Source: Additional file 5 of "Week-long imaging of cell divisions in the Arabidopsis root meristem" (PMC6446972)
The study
The authors develop a simple on-stage growth chamber and automated tracking for a standard inverted confocal microscope, so that Arabidopsis thaliana roots can be filmed for up to 1 week and individual cells of the root meristem followed through their divisions.

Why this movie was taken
It shows one living root in the chamber, sandwiched between a coverslip and an agar block, without the fishing-line guides used in other runs. Nuclei are red (35S::H2B-mRFP1, a histone fusion); the quiescent center (QC), a small group of slowly dividing cells in the root tip, is cyan (pWOX5::GFP(ER), recoloured from green). The seedling was moved to the chamber 2 days after germination. Single panel; each frame is a maximum projection of a confocal stack covering at least about half the root's thickness (20x objective, 2.5x zoom). The stage automatically follows the QC signal and the stacks were drift-corrected afterwards. Stacks were taken every 13 min; the printed clock runs from 0 to 168 hours. No scale bar is shown.

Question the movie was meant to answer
Can one root tip be kept in view for a week, and how do its growth, position and the two markers behave over that time without guides?

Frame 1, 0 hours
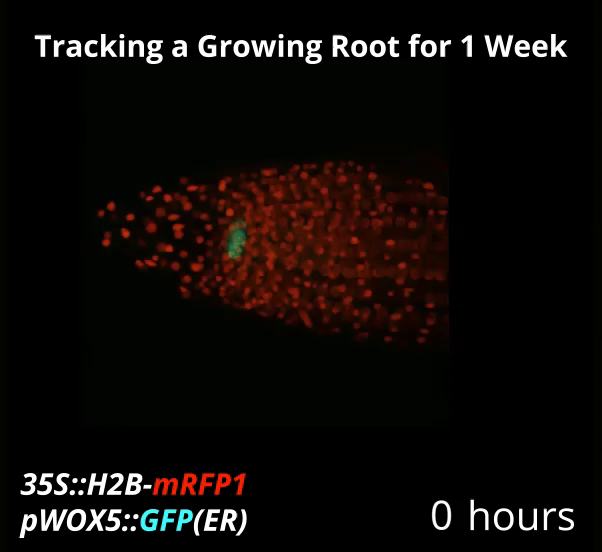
This root tip is a self-renewing growth zone organised around the quiescent center (QC), and it starts the week with that organisation intact. The pWOX5 reporter marks one compact patch of cells lying across the root axis, where the QC should be. From other work, QC cells divide rarely and hold the surrounding stem cells undifferentiated, partly through WOX5. Stem-cell daughters on the shoot side divide several times in files, then elongate and push the tip forward. Daughters on the tip side become root cap, which protects the meristem, senses gravity and is eventually shed.

H2B-mRFP1 shows both outputs: small, crowded nuclei fill the meristem behind the QC, falling into lengthwise files farther shootward, while fewer, widely spaced nuclei ahead of it belong to the larger cells of a well-developed, tapering cap. The projection stacks cell layers, so it exaggerates the crowding in the meristem.

A single frame cannot show growth rate or division. Because the stage follows the QC, growth should appear mainly as cells moving shootward away from it, with the tip staying in view. The test is whether an unguided root keeps growing, holds its direction and retains a confined WOX5 domain through a week of confinement and repeated laser exposure.

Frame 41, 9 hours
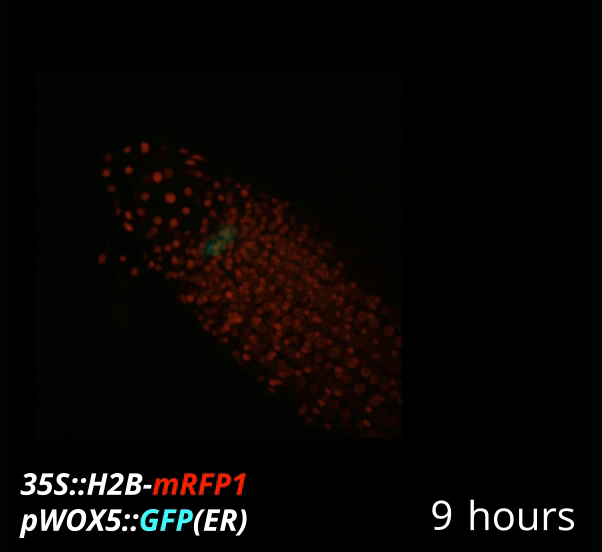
The root tip is reorienting while its meristem keeps its organisation. Over the first 4 hours the meristem tilts slowly, while the cap points almost the same way and a shallow bend forms across the tip. Little changes until about 7 hours, then the whole tip swings sharply by 9 hours. Uneven elongation further shootward, out of view, could steer the tip. But a pause and then an abrupt swing looks more like an unguided root pushing against resistance, buckling and slipping between agar and coverslip; this is a guess.

A few cap nuclei now splay out from one flank, so some outer cap cells are probably loosening or dragging on the agar. The WOX5 patch turns with the root and stays compact across its axis, so QC identity survives the reorientation. Both markers dim, mostly within the first 4 hours, but not equally: the WOX5 signal loses more than half its displayed brightness and the nuclei about a third. Bleaching or greater imaging depth could explain both, since a fluorophore or a deeper tissue can fade faster; a fall in WOX5 expression cannot be excluded.

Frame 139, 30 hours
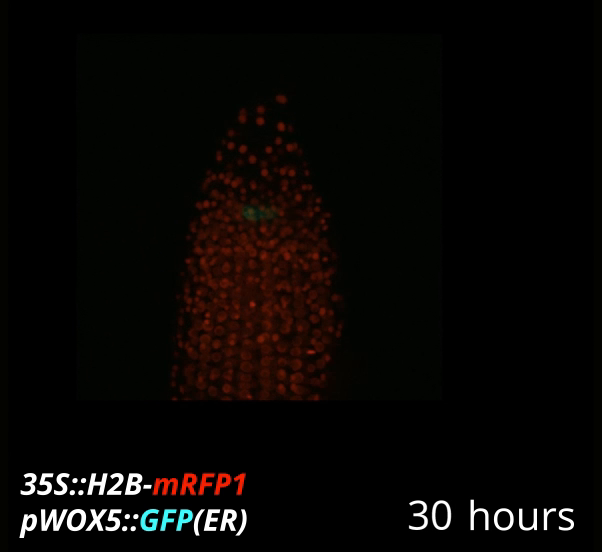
The root keeps growing while its tip sweeps widely, first one way and then back. Between 9 and 19 hours it turns through nearly half a circle, then reverses, slowly at first and faster after 23 hours. A sustained swing and reversal fits alternating unequal elongation on opposite flanks, so my slip-and-buckle guess now looks incomplete, though friction may contribute. On an inverted microscope gravity probably acts across the image plane, giving the root little in-plane guidance.

The loosened cap cells come away: by 16 hours their nuclei form a loose group clear of the flank, well shootward of the QC, and they later leave view. The advancing tip has apparently left them behind, and the cap ends slimmer.

The meristem's files stay orderly. A paired compact figure at 16 hours and a crosswise bar at 30 hours are probably anaphase and metaphase chromosomes, from divisions lengthening files. The WOX5 patch remains confined, so the QC persists, but its signal falls by roughly another 40% while the nuclei barely dim. Faster GFP bleaching, a deeper QC or weaker expression could each do this.

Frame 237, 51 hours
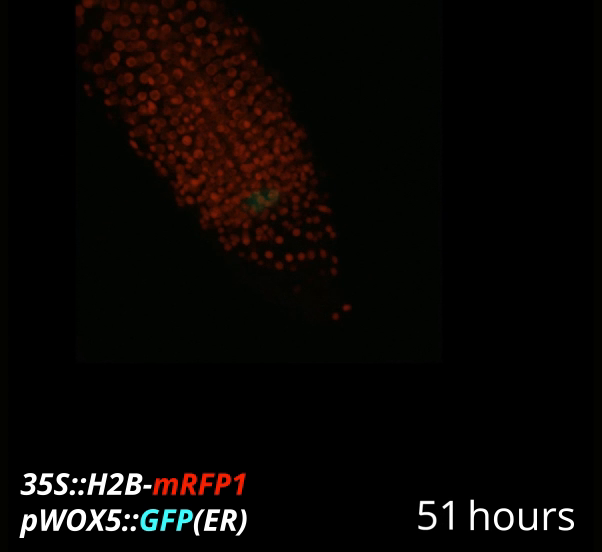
The root keeps steering itself while its stem-cell centre holds, and its cap now appears to be renewing again. After a small tilt at 33 hours that reverses by 37 hours, the tip turns steadily one way through nearly half a circle: fast to 44 hours, slower to 48, then fast again. This sustained turn, with the meristem curving smoothly, supports unequal elongation between flanks, mostly out of view, rather than simple slipping.

Until 48 hours cap nuclei continue to the apex. By 51 hours they end in a neat arc, beyond which a faint haze and two nuclei remain. The outermost cap is probably dying or loosening as a unit; in other work, Arabidopsis columella cells and their neighbours slough off in packets and die during and after shedding [PMC7615778]. Nuclei that disappear while a faint outline of the layer stays attached fit death before detachment here, although tilt out of the imaged depth could also hide nuclei.

Bright bars across files, clearest at 41 hours, are probably metaphase plates, so division continues. The WOX5 patch turns with the axis and looks deeper at 48 hours, but a changed viewing angle could explain this; I see no sustained spread.

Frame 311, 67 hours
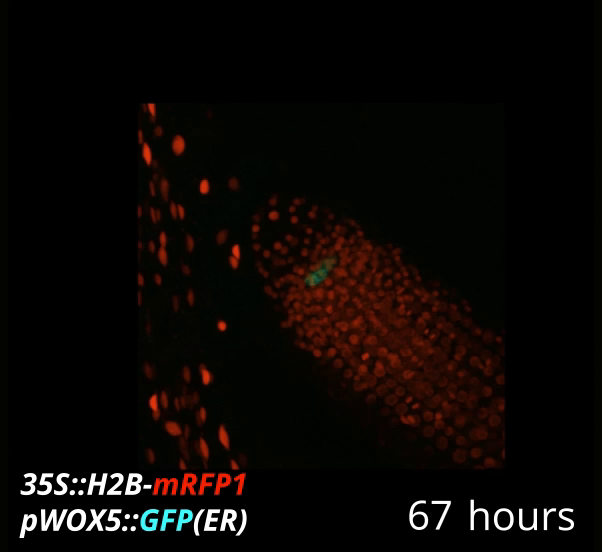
The root has probably looped back toward its own older tissue, still steered by unequal elongation out of view. The tip turns one way through nearly another half circle: quickly to 59 hours, hardly at all to 65, then sharply by 67. Large, bright, spindle-shaped nuclei, typical of long, differentiated cells, enter view ahead of the cap at 66 hours. The tip then swings about 40 degrees in under an hour, so contact with the older root or its hairs may have forced that swing, a guess. In other work such cells enlarge their nuclei by endoreduplication; less bleaching may also brighten these. A neighbouring root is possible.

The two distal cap nuclei ride with the apex until 56 hours and are gone by 59; the cap then looks short and rounded. That supports loss of a dying outer layer, although detachment itself is not visible.

The QC also divides. A closer view of this same root (Additional file 15) shows one QC cell splitting along the root axis at about 60 to 61 hours, its daughter displaced into the cortex/endodermis initial position; this projection cannot resolve it. The WOX5 band, narrow again from 56 to 62 hours, starts to brighten. Paired figures at 62 hours suggest meristem division continues.

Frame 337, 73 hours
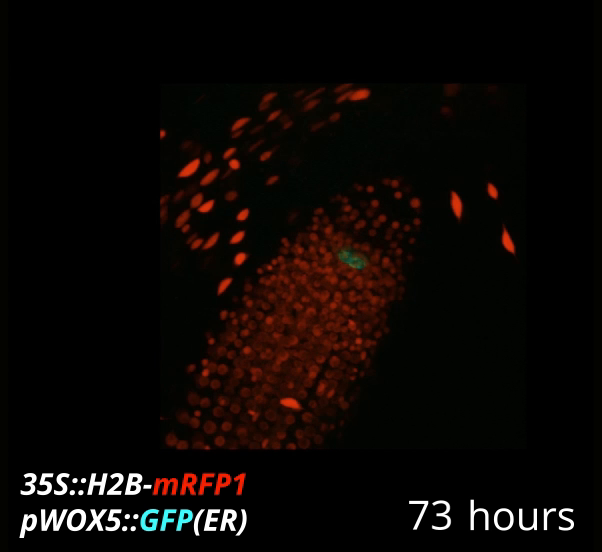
The root turns away from its collision course with older tissue and now runs alongside it. The tip swings one way through about a quarter circle: quickly to 69 hours, little until 71, then faster again. The files of long, spindle-shaped nuclei beside it curve in the same sense, which strengthens the self-looping idea, with the tip now growing along the inside of its own earlier bend. The older root or its hairs probably deflect it, adding to uneven elongation out of view.

Isolated bright nuclei with drawn-out tails lie well clear of those files and are probably in root hairs, whose nuclei are elongated and mobile in other work. Some appear ahead of the cap, others beside or over the meristem, as expected if the tip is pushing among hairs.

The meristem does not visibly suffer: a crosswise bar at 68 hours suggests a metaphase plate, the cap keeps its length, and the WOX5 patch turns with the axis, still compact.

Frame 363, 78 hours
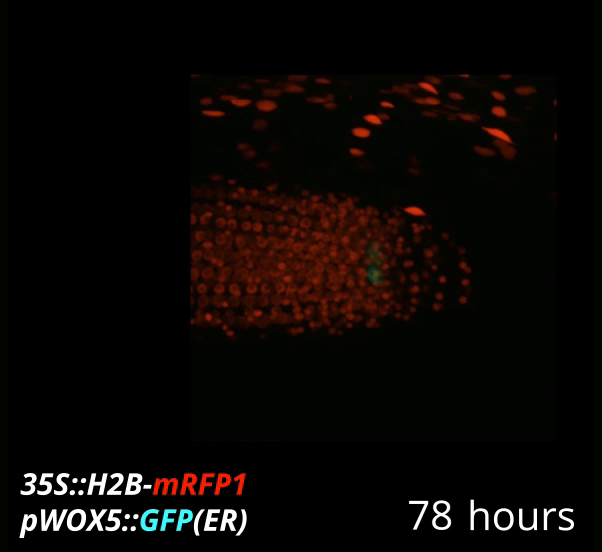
The root finishes its turn and settles parallel to what is probably its own older tissue. The tip swings the same way through roughly another 70 degrees, most of it by 75 hours, then much more slowly as it comes into line with the files of spindle-shaped nuclei. That slowing fits a tip guided by contact: probably the older root or its hairs resist growth on one side, while uneven elongation out of view supplies the bend. Probable hair nuclei at first overlap the meristem and cap, but later lie mainly in the gap between tip and older root.

As the turn slows, regular files of round nuclei line both flanks and cap nuclei fall into tiers. The axis has probably levelled into the imaged depth, exposing existing order. The WOX5 domain becomes a longer band across the axis with one fainter end, plausibly QC cells at different depths, not spread into new tissue. A bright pair at 76 hours is probably anaphase, so division continues.

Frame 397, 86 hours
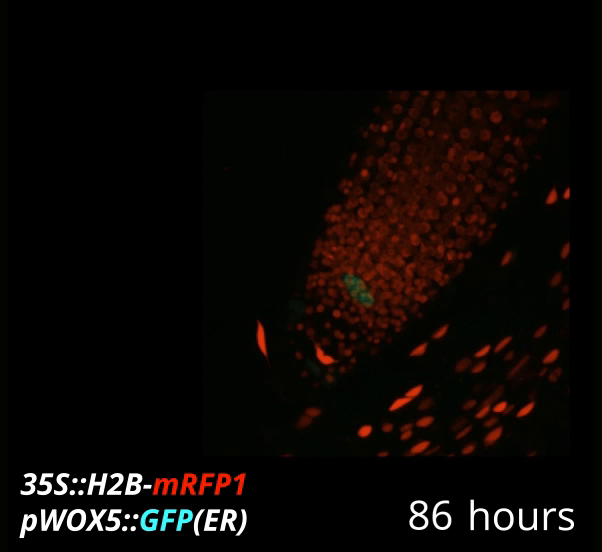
The root keeps coiling: its settling into line with the older tissue was only a pause. From 80 hours the tip turns the same way again, slowly at first and then steadily, through about 120 degrees. The files of spindle-shaped nuclei stay on the outside of this bend and curve with it, as expected if the root is tracing the inside of its own loop. The older root and its hairs could guide it, but contact alone need not explain this. In other work, Arabidopsis roots coil on horizontal agar, so a persistent growth asymmetry may contribute.

Divisions look frequent: several bright bars and paired figures at 80 to 82 hours, some near one another, are probably metaphase and anaphase chromosomes. The QC remains one compact WOX5 patch. Probable hair nuclei reach the cap by 86 hours, and one overlaps it. Faint haze outside the meristem at 85 to 86 hours is probably hair or shed-cell autofluorescence, not new WOX5 expression. The tiered cap becomes irregular, perhaps by tilting.

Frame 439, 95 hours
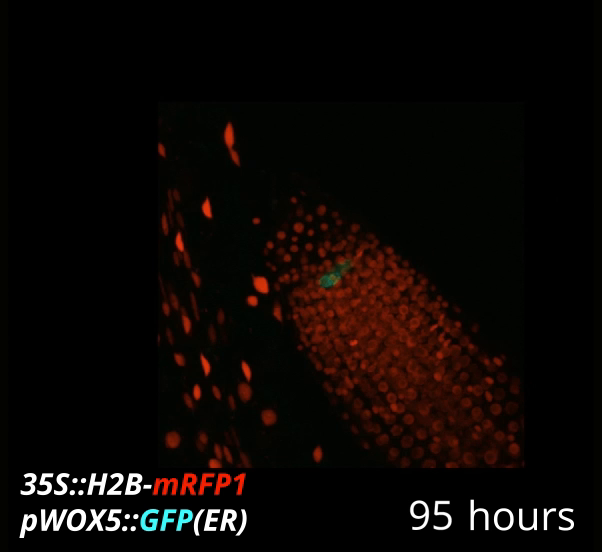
The tip keeps coiling in the same sense, but in steps that fit the shape of the older tissue beside it. It turns about 45 degrees by 89 hours, runs nearly straight until 93 while the files of spindle-shaped nuclei lie straight alongside, then turns again. From 93 hours those files curve across its path and probable hair nuclei crowd the cap; by 95 the tip has swung roughly another 50 degrees, up to 20 degrees within one 26-minute step, lining up more nearly with them. This timing fits contact guidance by hairs or the older root. But the tip also ran nearly straight along almost the same line, heading alternately each way, near 46 and 63 hours, before any neighbour was in view. So contact is not needed for the turn-and-run rhythm, and an intrinsic growth bias may set both rhythm and direction.

One probable hair nucleus overlying the meristem shifts shootward relative to the QC between 88 and 89 hours, as expected if the tip advances beneath it, although hair nuclei also move themselves.

Orderly meristem files reappear from 89 to 94 hours and are obscured again at 95, so tilt probably explains much of the changing order. The QC keeps its compact WOX5 domain, and bright bars at 95 hours suggest division continues.

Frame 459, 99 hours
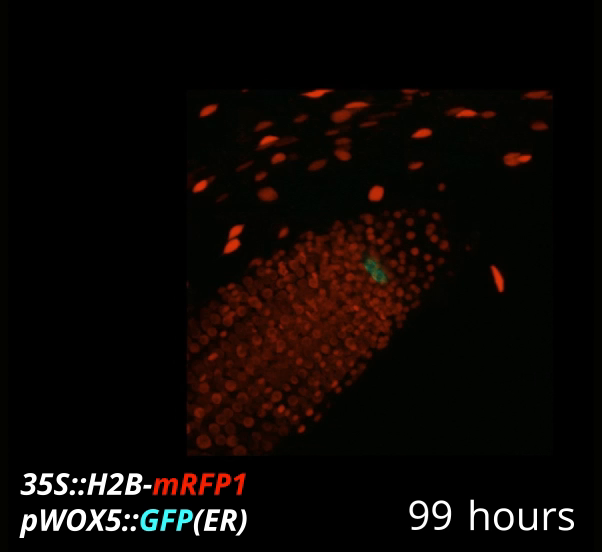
The tip keeps coiling in the same sense, this time with no clear pause: it turns through roughly 100 degrees in four hours, fastest after 98 hours. The files of spindle-shaped nuclei change from a band along its flank to an arc across its path, then lie nearly parallel to it again by 99 hours, so the tip is still tracing the inside of the older bend. A gap holding probable hair nuclei remains between them, so any contact guidance probably comes through hairs rather than the older root itself. The near-continuous turn also keeps intrinsic coiling plausible. From 98 hours one probable hair nucleus lies on the inner side, then just ahead of the cap, so a hair may cross the path.

Meristem files show clearly at 97 to 98 hours, and bars and close pairs up to 99 hours suggest continuing divisions. The WOX5 domain loses its faint end and shows two adjacent cells with dark centres, as expected for ER-targeted GFP excluded from nuclei; tilt, rather than QC loss, probably explains its shortening.

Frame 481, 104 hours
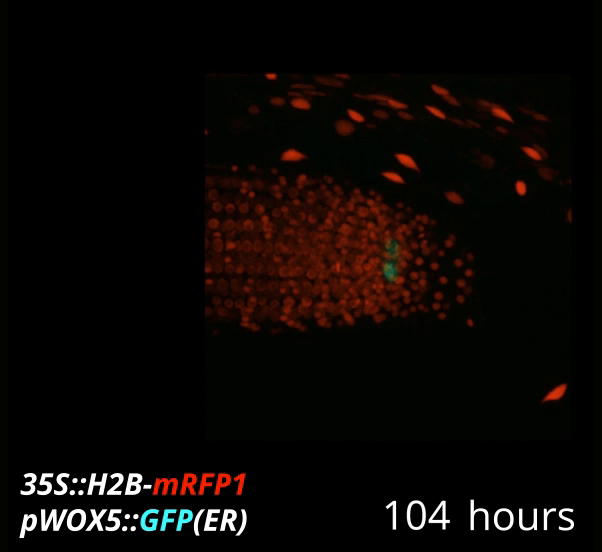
The tip is still coiling in the same sense but decelerates: it turns through about 45 degrees, fastest before 100 hours, then eases into line with the probable older tissue beside it. By 104 hours those files of spindle-shaped nuclei curve across the path ahead, so the approach-and-align pattern continues; contact through hairs remains plausible, alongside intrinsic coiling.

The root is clearly advancing. A faint streak in the older tissue, probably autofluorescent debris or a hair wall, starts ahead of the QC and ends well shootward of it by late in hour 101. If the streak is fixed, the tip advances more than a meristem width in about 1.5 hours.

Orderly files return from 100 hours and the WOX5 domain regains its second, fainter portion, becoming a two-lobed band by 104. That supports tilt, not QC loss, as the cause of its earlier shortening. Bright crosswise bars at 102 to 104 hours are probably metaphase plates, so cell production continues. One cap nucleus stays at the outermost edge, shifting toward the inner flank of the bend, perhaps a loosening cell.

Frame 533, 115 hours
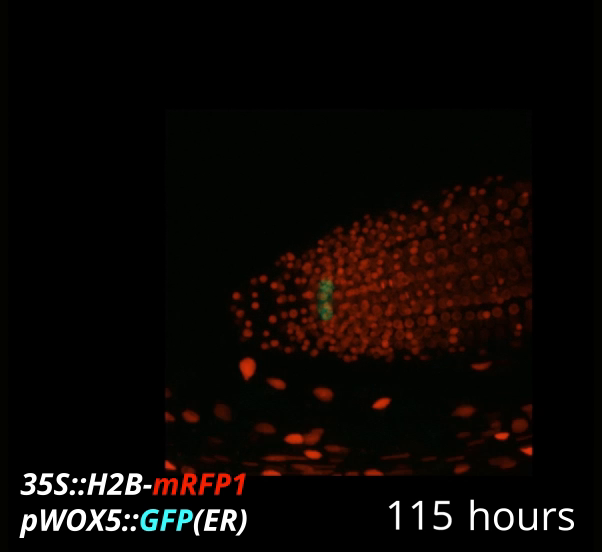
The root completes another half circle of its coil, then makes its first clear correction in the opposite sense since coiling began. The tip turns slowly to 106 hours, fastest between 108 and 110, and hardly at all after 112. Its older tissue stays on the outer flank, and the gap between them widens by 114 hours, so the tip seems to steer slightly past parallel. By 115 hours it has swung back about 10 to 15 degrees and the gap has narrowed, with a probable hair nucleus just beside the cap. Fixed one-way coiling alone would not predict this reversal; a growth bias modified by contact, or relaxing hairs and agar, could.

The WOX5 domain becomes one narrow row spanning the axis, with several nuclei showing within it, so the QC appears intact and seen edge-on. Files and cap tiers are clear from 112 hours. A bright pair at 110 hours and crosswise bars at 112 and 115 are probably anaphase and metaphase chromosomes, so division continues. The outlying cap nucleus is no longer identifiable by 108 hours, perhaps shed.

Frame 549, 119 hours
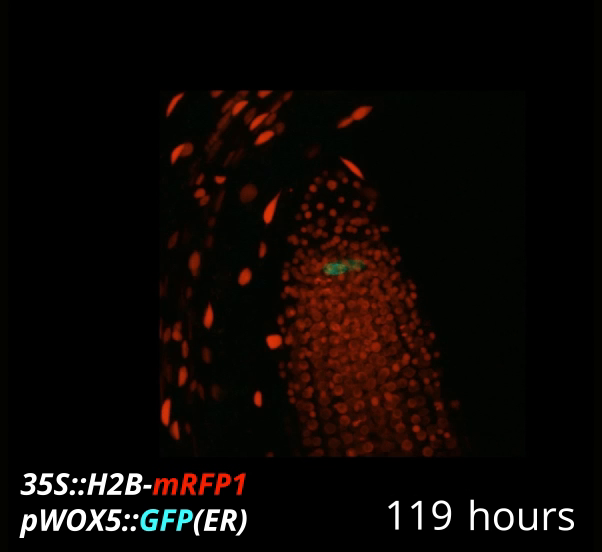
The root resumes its coil, so the counter-swing at 115 hours was only a brief interruption. The tip turns in the original sense through roughly 90 degrees, slowly to 116 hours and then steadily faster than before. By 116 hours the older tissue curves into the path ahead, and the tip then swings round to run beside it, repeating the approach-and-align pattern. Unequal elongation out of view presumably supplies the bend, with hairs perhaps guiding it: probable hair nuclei touch or overlap the meristem flank at 116 and 119 hours, and one lies obliquely across the cap apex by 119.

The clear files of 115 to 116 hours blur during the turn and partly return shootward by 119, as tilt would produce. The WOX5 row likewise becomes one brighter, rounded part with a fainter extension, still confined to the QC position. Bright compact figures just shootward of it at 119 hours may be mitotic cells close to the QC, though projection leaves their layer uncertain.

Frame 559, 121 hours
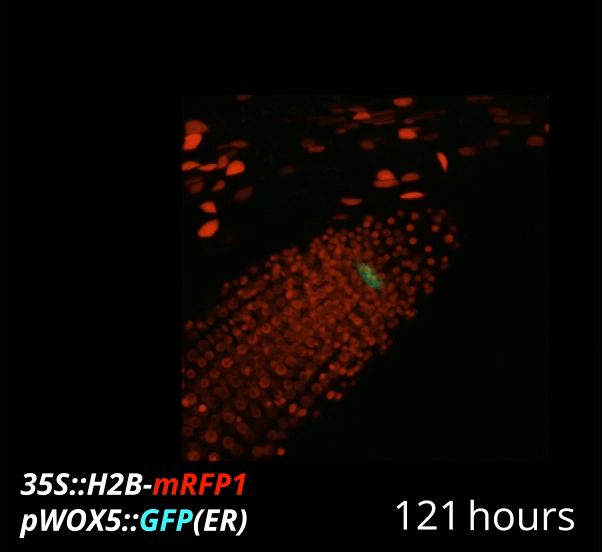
The root keeps coiling in the same sense without a pause, and its tip turns through roughly another 60 degrees in about two hours. The QC, cap and visible meristem swing round together with little bending between them, so unequal elongation further shootward, out of view, is still the likely driver. The older tissue stays on the outer flank and now runs across the path ahead at a shallow angle, so the tip is converging on it again.

The probable hair nucleus lying across the cap apex at 119 hours is off it soon afterwards, so that hair did not visibly block the tip. By 121 hours, other probable hair nuclei lie close to the outer flank of the cap and meristem, where hairs could help guide the next alignment.

The WOX5 domain turns with the axis and shortens to one compact oval, probably through tilt, so QC identity persists. The compact figures beside it are soon no longer distinct, which would fit brief mitoses, though a change of viewing angle could also hide them.

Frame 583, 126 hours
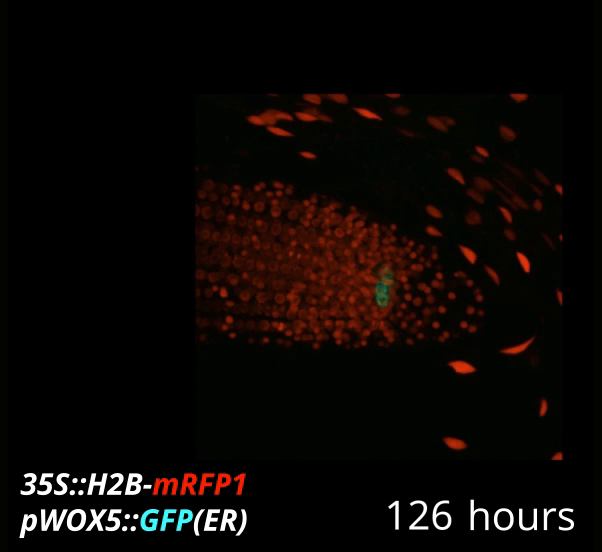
The root keeps coiling in the same sense but brakes as it aligns with the older tissue, repeating its turn-and-run pattern. The tip turns about 40 degrees, most of it by 123 hours, runs almost straight through 124, then begins bending again by 126. Older tissue lies along the outer flank during the straight run and curves across the path ahead by 126, so renewed turning again coincides with an obstacle. Probable hair nuclei now lie ahead of the cap and on its inner flank, so the tip is apparently entering a hair-filled space, where contact could guide it without dictating its direction.

Orderly files reappear as the axis levels, and several crosswise bars in separate files at 124 hours are probably metaphase plates, so meristem cells still divide after five days. The WOX5 domain lengthens into two distinct cells with dark nuclei plus a fainter extension. This repeats its earlier tilt-dependent appearance, so I see no convincing spread beyond the QC.

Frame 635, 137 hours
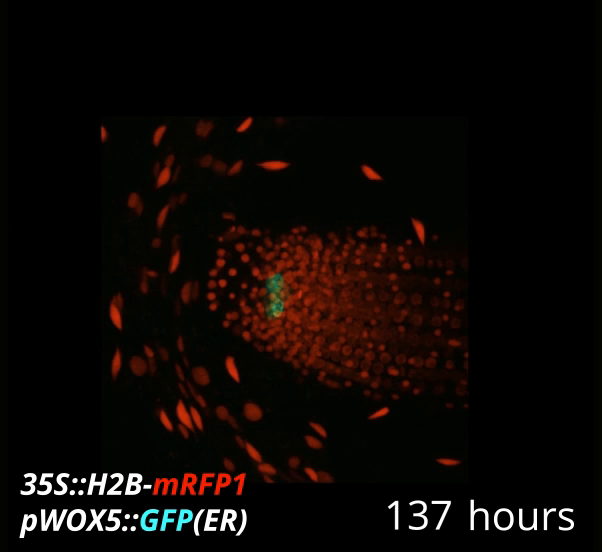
The root completes roughly another half circle of its coil in the same sense, again as turn, run and renewed turn, but it now advances more slowly. The tip swings about 140 degrees by 130 hours, mostly after 128 and including about 65 degrees in under an hour and a half, then eases into a nearly straight run from 132 to 135. Older tissue slips shootward past the tip at roughly 0.9 meristem widths per hour until 127 hours, then at only about 0.4 to 0.6, on bend and run alike. The slowing begins as the tip reaches older tissue lying across its path, so crowding inside its own coil may resist it; accumulated light exposure or an ageing chamber are alternatives. If the older tissue is itself pushed back, true elongation is underestimated.

Around the straight run the cap is long and tapered, with a few nuclei still at its apex to 135 hours. By 137 those are gone and the cap is blunt and about a third shorter. Outer cap cells may have been shed or pushed aside as the tip meets older tissue and hairs, but tilt could also foreshorten it; I do not see detachment.

The WOX5 domain stays a compact, two-lobed band, and bright bars at 134 and 137 hours, the latter just shootward of the QC, are probably mitotic chromosomes.

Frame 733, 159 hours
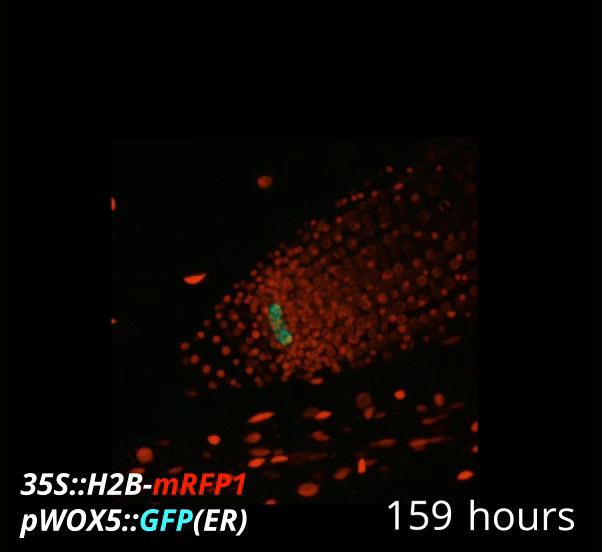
The root draws almost one more full circle of its coil in the same sense, so growth and steering persist into the seventh day, though the tip passes its older tissue at only about half a meristem width per hour. The tip turns about 130 degrees by 141 hours and eases into a nearly straight run between 143 and 152, then swings roughly 80 degrees by 155 and another 60 by 159. Its probable older tissue stays on the outer flank, and by 152 it lies across the path ahead, just before the second swing. This repeats the turn-and-run pattern, in which hairs or older tissue could time the turns while an intrinsic bias sets their direction.

The cap looks longer again from 145 hours, tapered by 152, so tilt probably explains much of its shortening at 137, although renewal after shedding remains possible. The WOX5 patch is similarly rounded at 141 hours and then returns to a narrow two-lobed band, indicating a stable QC. Its signal reaches the brightest levels of the week, near 141 and again around 150 to 153 hours, with a sharp dip at 143 as the tip straightens. Such a quick dip points to viewing depth, so this is not clear evidence of stronger expression. At 159 hours a bright parallel pair far shootward is probably anaphase, so division continues.

